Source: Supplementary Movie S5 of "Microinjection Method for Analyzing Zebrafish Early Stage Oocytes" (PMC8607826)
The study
The authors describe a protocol for injecting mRNA into small stage I zebrafish oocytes (40–100 µm). Small clumps of ovary from juvenile or adult females are embedded near the surface of a 0.8% agarose disk, covered with L-15 medium and injected under a stereomicroscope.

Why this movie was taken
It demonstrates the injection step. A single transmitted-light colour view shows a clump of oocytes; injection uses a fine glass needle on a micromanipulator with a digital microinjector. There is no fluorescent marker in this view. The protocol's mix contains 0.1 M KCl and mRNA, with optional 0.01% phenol red as a visible tracer; the mix used here, the fish genotype and the fish age are not stated. Many frames are repeats (about 366 distinct of 1128). No clock, frame interval or scale bar is given.

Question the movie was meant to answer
How is the needle used on oocytes in an embedded clump, and what visible changes, if any, occur in each oocyte?

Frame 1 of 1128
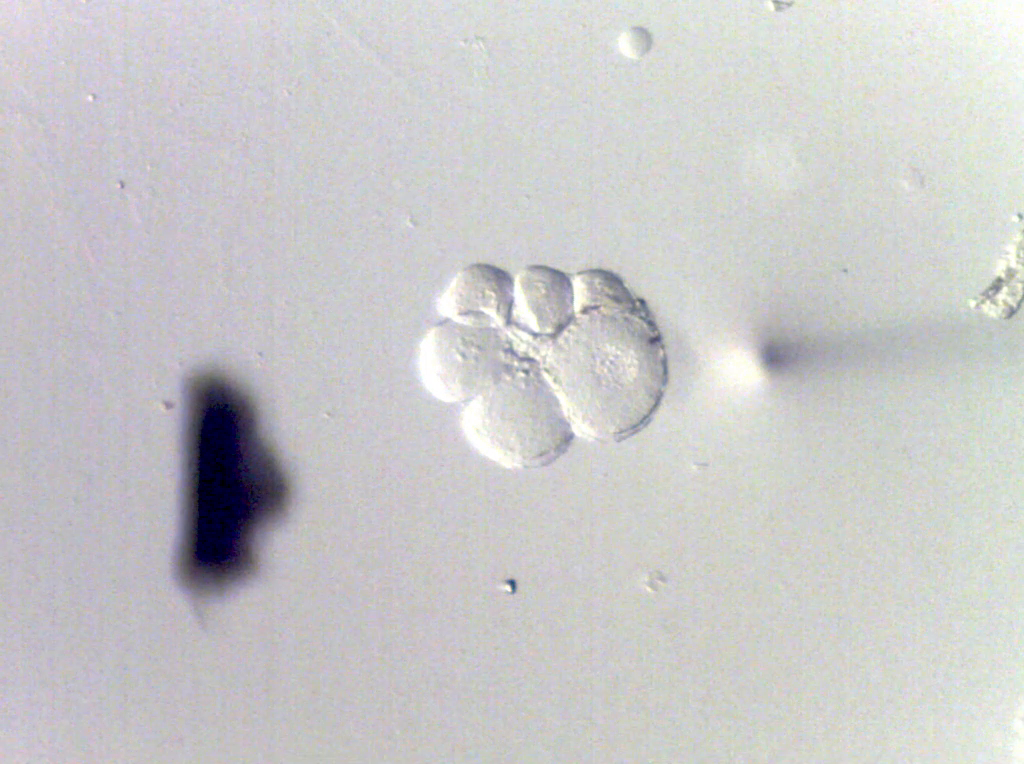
The clump holds about six young zebrafish oocytes, still packed together as they were in the ovary, where each would normally grow for weeks while paused in meiotic prophase. Stage I oocytes are known to have a large nucleus, the germinal vesicle, with many nucleoli, and a cytoplasm rich in RNA and organelles, including the Balbiani body that marks the future vegetal pole. Thin somatic follicle cells come to enclose each oocyte and support its growth. These cells are translucent, as expected before yolk accumulates, and the granular patch in the middle of the largest is probably its germinal vesicle with nucleoli. The rough material between neighbours and along the largest oocyte's outer rim is probably follicle or stromal tissue.

The experiment will test whether a needle can cross these coverings and the oocyte membrane to deliver mRNA, which the cell's own ribosomes could later translate, without the cell bursting. Translation itself cannot be seen here, since nothing in this view reports it.

For now the oocytes look undisturbed: their outlines are smooth and rounded, flattened only where they press on one another, and none is leaking. The needle is beside the largest oocyte but blurred, so it lies outside the oocytes' focal plane and has not entered any cell.

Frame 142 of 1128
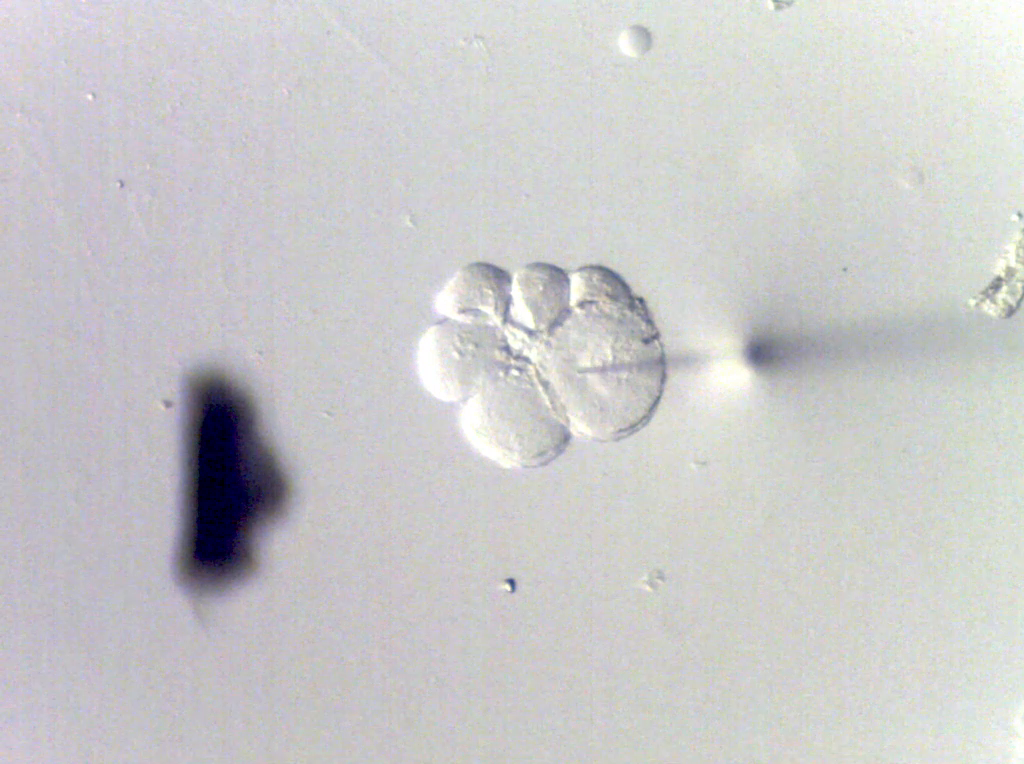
The needle tip is probably pressing into the surface of the largest oocyte but has not clearly broken through. The fine shaft came into view gradually, first near the rim and then deeper, and its end now lies past the central granular patch, nearly as sharp as the cell. As the tip advanced, the patch became smeared and faint streaks spread out from the shaft. A pliable follicle covering and membrane would do this if they were being stretched into a dimple; an open puncture would more likely let them relax. A tip already just inside the cell cannot be excluded. The dark blurred point beside the clump is probably the needle's thicker part or its passage through the medium surface.

The shaft is more blurred over the outer rim than at its end, so it probably slants down over the rim and meets the cell's upper face near the middle. The rim is not clearly dented, no cytoplasm spills out and the neighbours keep their shapes. The presumed germinal vesicle is harder to discern, which fits an overlying surface that is stretched or an overlying shaft, and does not show that it was pierced. Without any tinted or clear pool, delivery of fluid is not yet shown.

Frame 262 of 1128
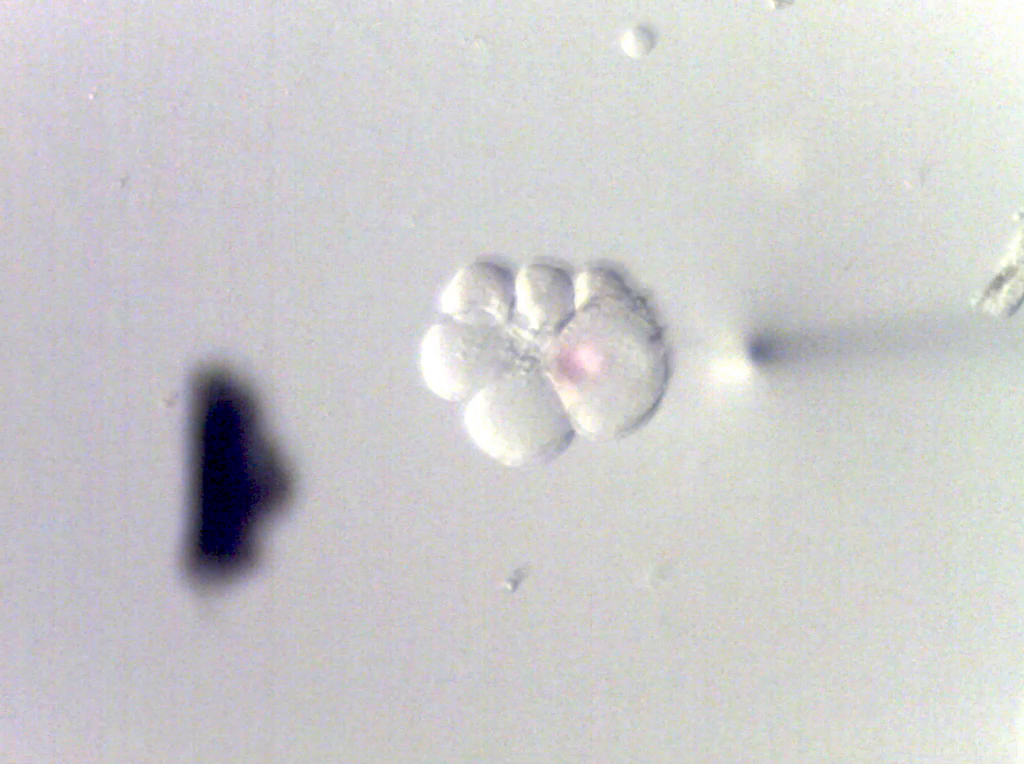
The largest oocyte has now been entered and has received fluid, and the tint at the needle tip shows that this mix contained a tracer, almost certainly the optional phenol red. The tip first kept stretching the surface. It then sprang forward in one step, toward the side facing the clump's centre, as the smeared granular patch reappeared and the surface relaxed. That release is what a dimpled covering and membrane should do when they give way. The shaft is sharp only beyond a small pucker near the cell's middle, so entry was probably through the upper face rather than the outer rim.

Fluid arrived in two steps, a small tinted streak and then a compact, rounded pool, as expected from repeated pressure pulses, although a pocket beneath the membrane remains possible. The shaft then left while the pool stayed. While the cells were still sharp, the strongest tint fell by about two fifths and the tinted area roughly doubled, yet the tint summed over the cell hardly changed. The dye is therefore spreading outward more than it is being lost; mRNA, being far larger, should spread more slowly. Only the latest blurring is exaggerated by focus.

No tracer trails along the needle's path or enters neighbours, and the rim stays rounded without obvious swelling. The puncture has therefore probably closed; in other cells, calcium entry drives such membrane resealing [PMC9527316].

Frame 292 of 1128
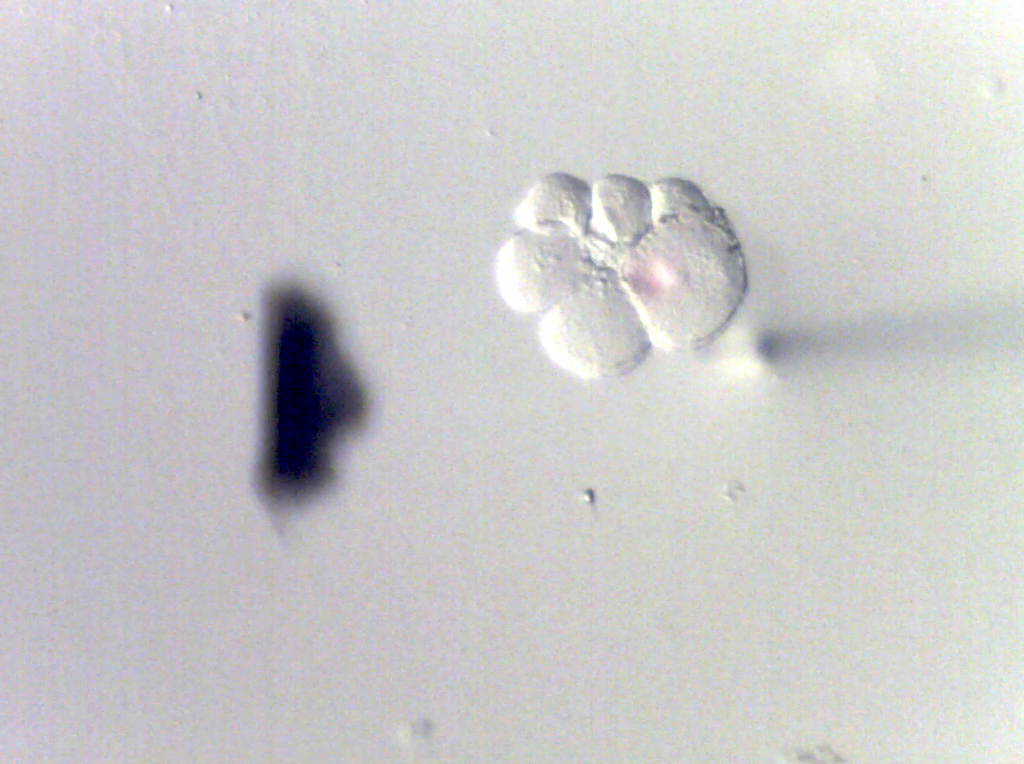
The injected oocyte is holding its load. The phenol red-like pool stays in the same part of the cell, beside the border facing the clump's centre, while the operator moves the disk and refocuses. The clump and surrounding debris shift together past a nearly stationary needle, so the oocytes are not moving themselves.

With the cells sharp again, the pool is about as broad and as pale as it was just before the refocus, and the tint summed over the cell has not fallen. Most of the earlier broadening was therefore real spread of dye, with focus adding only the final blur. The pool still has a stronger core, with one bright and one shaded flank, as a watery drop in denser cytoplasm might refract light. Such a small dye should spread quickly in open cytoplasm, so organelles or binding may be slowing it, or part of the fluid may sit in a pocket near the membrane; without a time scale these cannot be separated.

The rim remains smooth, nothing leaks and no neighbour is tinted, supporting a closed puncture. The needle, blurred outside the clump, has not entered another oocyte; the repositioning probably prepares for one.

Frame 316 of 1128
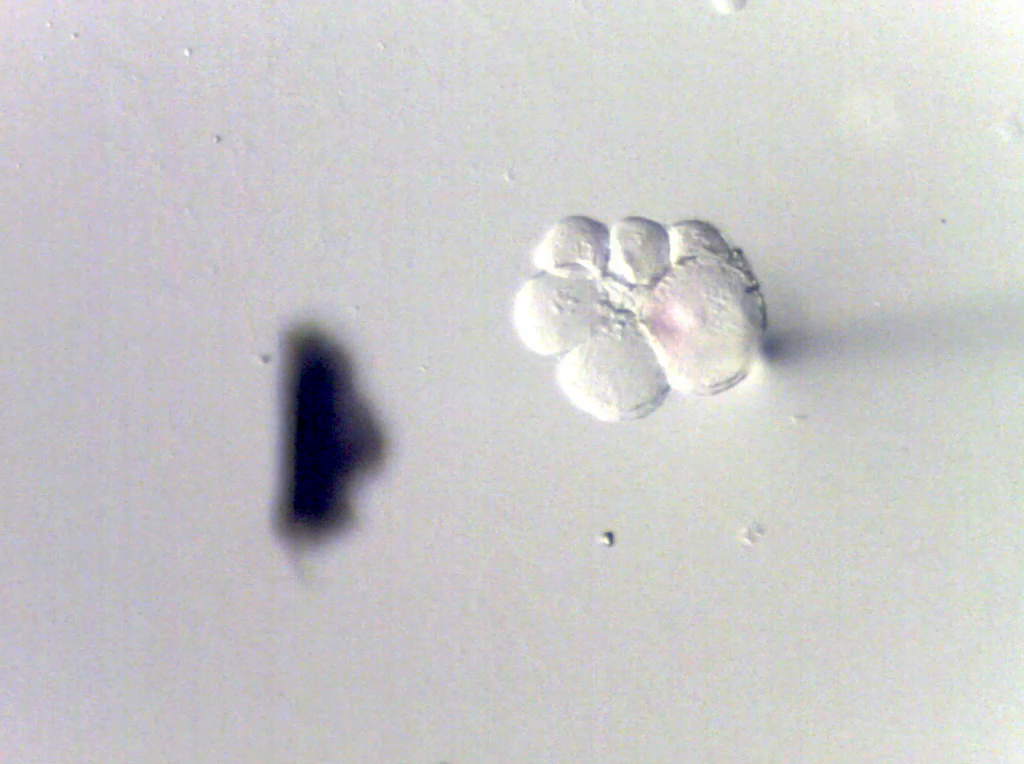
The injected oocyte keeps its load while the operator again shifts the disk, and no new injection takes place. The six cells move with the nearby debris as one rigid group and return to sharp focus with the same contacts. The agarose and the tissue joining the oocytes therefore hold the clump well enough that moving it does not shear the recently punctured cell.

The phenol red-like pool still sits against the border facing the clump's centre. It dims while the clump is blurred by motion but regains almost all its strength when the cells sharpen, so little real paling occurs here. Its edge looks slightly softer and broader, which would fit slow mixing into the cytoplasm, but the change is small. No tint has reached a neighbour and the rim has not collapsed, which continues to favour a closed puncture.

The blurred needle now lies beside the injected oocyte's outer rim only because the clump was moved toward it. It remains out of the cells' focal plane, and the rim is not dented, so a second entry has not begun.

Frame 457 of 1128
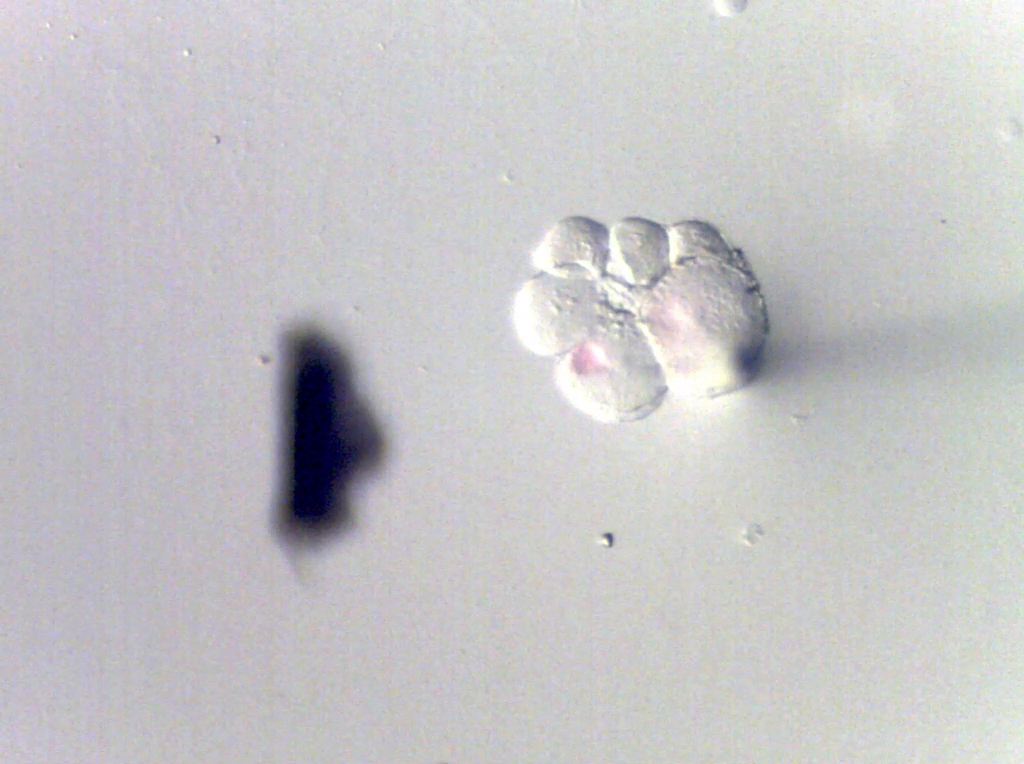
A second oocyte has now been entered and dosed: the neighbour sharing the largest cell's inner border. The needle came in across the largest oocyte, its shaft blurred there but sharp within the neighbour, so it probably slanted over the first cell, though passing through its edge cannot be excluded. The second cell first resisted: a faint shaded fold lay at the tip while it pressed near the cell's middle. The tip then sprang forward in one step and the fold vanished, as expected when a dimpled covering and membrane give way. The tip drew back slightly and waited before a tinted pool appeared abruptly around it. The shaft then faded from view, leaving the pool behind.

This pool is compact and has bright and shaded flanks, as the first was when fresh, so early confinement by dense cytoplasm, or in a pocket near the far membrane, is repeatable. The second oocyte neither collapses nor swells noticeably, and no tint leaks out.

The first oocyte's pool has meanwhile become paler and more diffuse. With the clump still and its rims sharp, this supports real mixing of the dye, although glare from the overlying needle weakens the comparison. Its rim remains intact.

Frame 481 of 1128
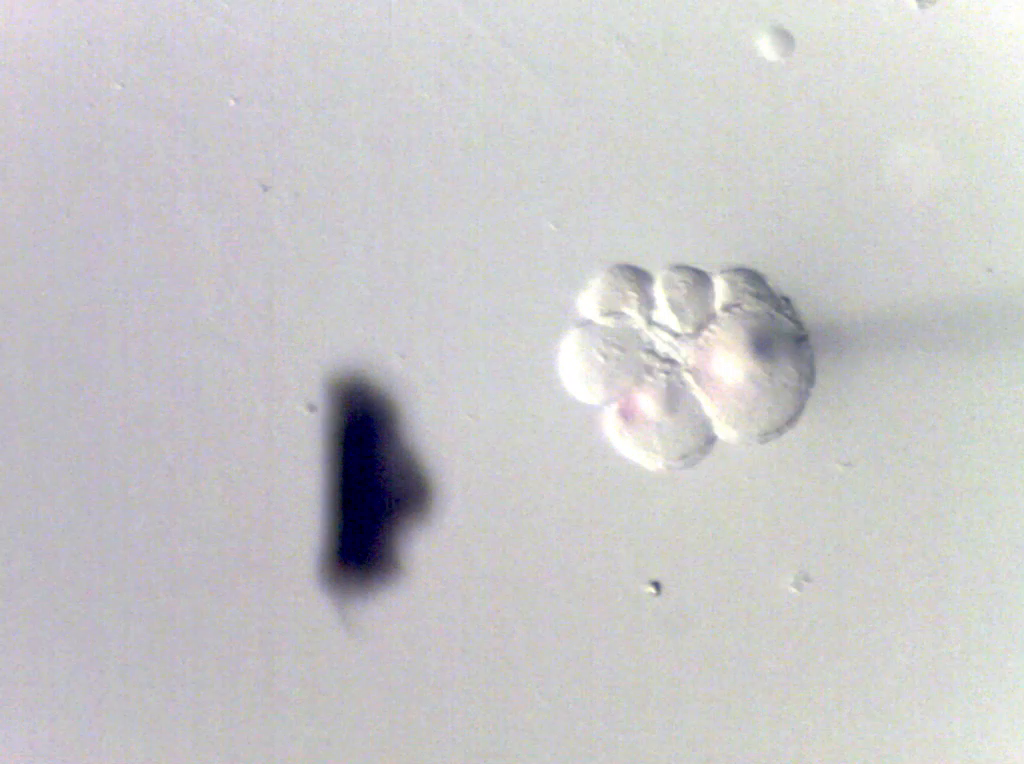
Both injected oocytes keep their doses while the operator repositions the disk, and no third injection occurs. The clump slides with the surrounding debris past a nearly stationary needle, blurring during the move and then sharpening with the same cell contacts, so the freshly punctured second oocyte also tolerates handling.

Its pool keeps the same place within the cell, near the border with its uninjected neighbour, so the fluid is held by the cytoplasm or a local pocket rather than sloshing freely. It looks slightly paler and less sharply bounded, as early mixing would produce, but the change is small and motion blur came between. The first oocyte's tint remains faint and broad. The bright patch inside that cell has shifted with the needle, so it is light bent by the glass, not injected fluid.

No tint appears in the uninjected cells and neither rim collapses. The blurred needle now overlies the largest oocyte and points toward the uninjected oocyte across the clump, probably the next target.

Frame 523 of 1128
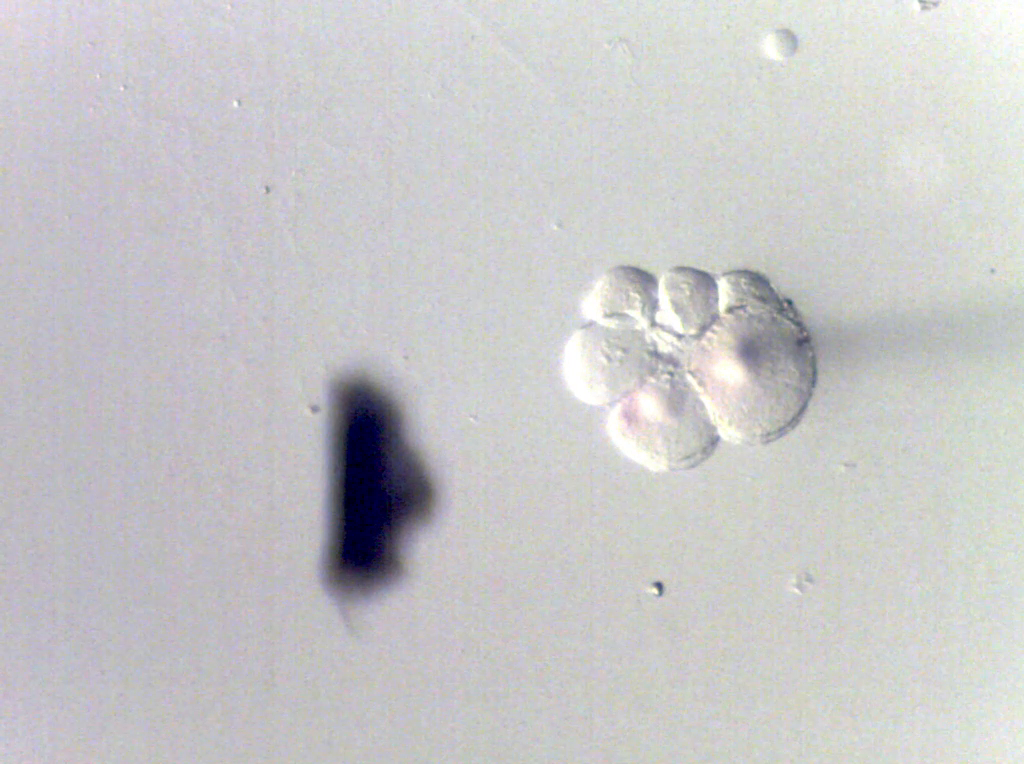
The second oocyte's dose is mixing into its cytoplasm. Its phenol red-like pool pales gradually and loses its sharp edge while the clump lies almost still, so motion blur is not a good explanation, though a slight focus change may contribute. The tint summed over the cell stays about constant as the pool's strongest part fades, so the dye is spreading inside the cell rather than escaping in any large amount, and no tint appears outside. The first oocyte's pool faded in the same way, which suggests that dense cytoplasm slows the small dye without trapping it. The dye does not show how far the larger mRNA has spread.

Both injected oocytes keep smooth, rounded rims and their contacts, so neither shows delayed collapse. The uninjected oocyte across the clump remains untinted, its central granules, probably nucleoli in the germinal vesicle, now clearer with focus.

A bright patch lies beside the needle's blurred shadow on the first oocyte. The second oocyte has a similar patch next to its pool with no needle over it, so light bent by the injected fluid may add to light bent by the glass. No third injection has begun.

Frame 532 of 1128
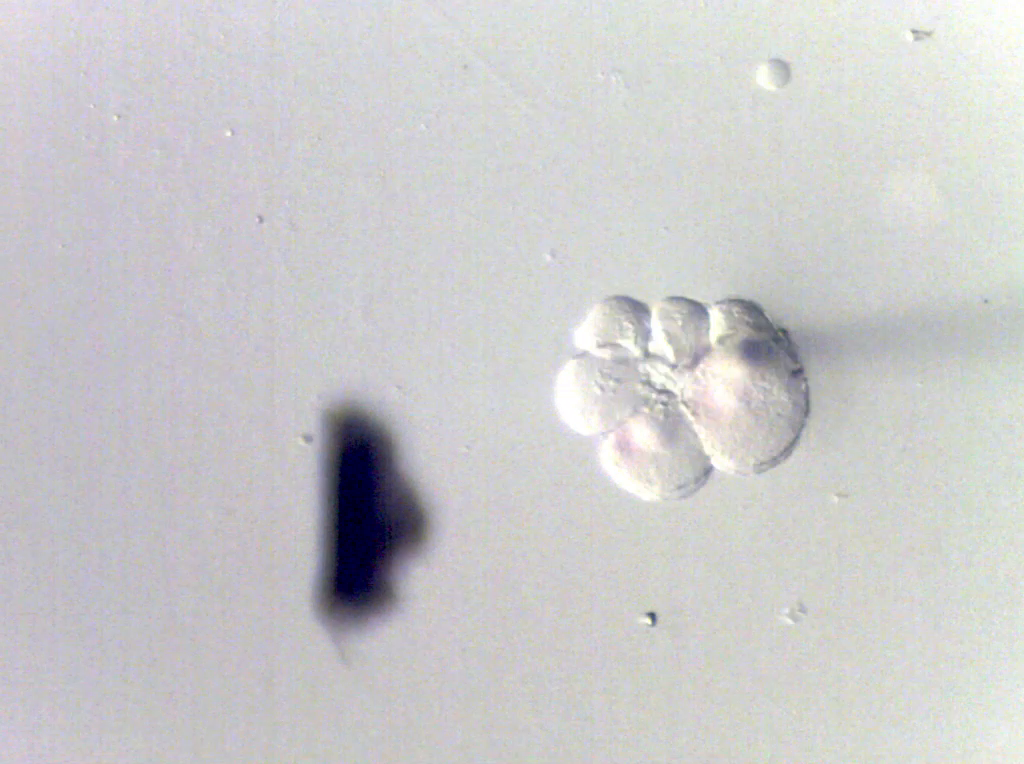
No third oocyte has been injected, and both dosed oocytes keep their load as the operator slides the disk again. All six cells travel with the surrounding debris, blur along the direction of travel and sharpen with the same contacts and rounded rims. The agarose therefore carries the movement without visibly shearing either punctured cell.

The second oocyte's phenol red-like tint stays beside its uninjected neighbour, at much the same strength once blur is allowed for, so this interval adds no clear evidence of further mixing. The first oocyte's tint remains faint and broad, and no uninjected cell is tinted.

The needle shadow now lies closer to the largest oocyte's border with its small neighbour, mainly because the clump moved beneath it. While the cells are out of focus, a darker bar, probably the far end of the shaft, also appears over the inner border of the third oocyte, across the clump. The needle is therefore probably already above the cells and pointing at that oocyte. No rim is dented, so entry has not begun.

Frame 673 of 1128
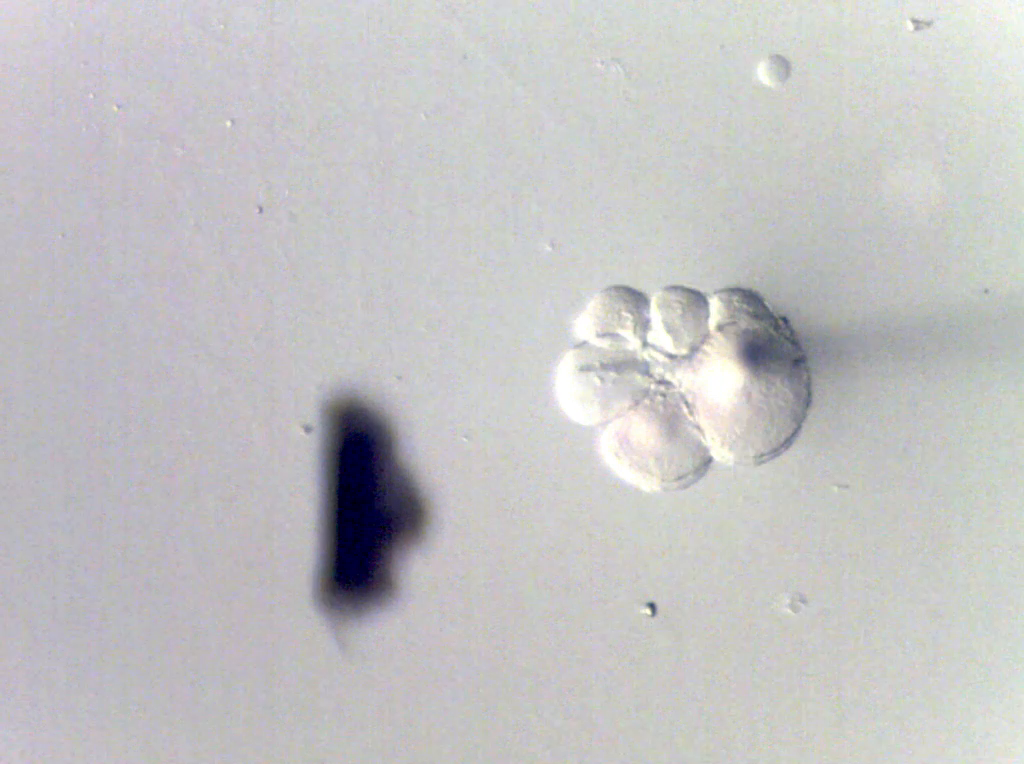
The third oocyte, across the clump from the largest, is now probably impaled but not yet dosed. The needle's shaft first showed as a blur near this cell's inner border, then sharpened as its tip crept past the middle with a faint shaded halo ahead of it. The tip then moved a little farther in one step, as it became sharper and the halo disappeared. This resembles the dimpling and sudden release in the second oocyte but is less marked. The shaft is blurred over the largest cell and inner border yet sharp at its end, so it probably slants down over the first oocyte and enters the third through its upper face. A tip resting on the surface remains possible until fluid appears inside.

The third oocyte's far rim shows no deformation larger than its focus-related variation. Near the end the disk shifts slightly and the tip draws back a little, without tearing the cell. The shaft runs over or beside the granules I took for nucleoli, so the germinal vesicle could be touched, but no disruption is visible.

The second oocyte's phenol red-like tint is paler and more diffuse, with little fall in the tint summed over the cell, consistent with continued mixing. Both dosed cells stay rounded.

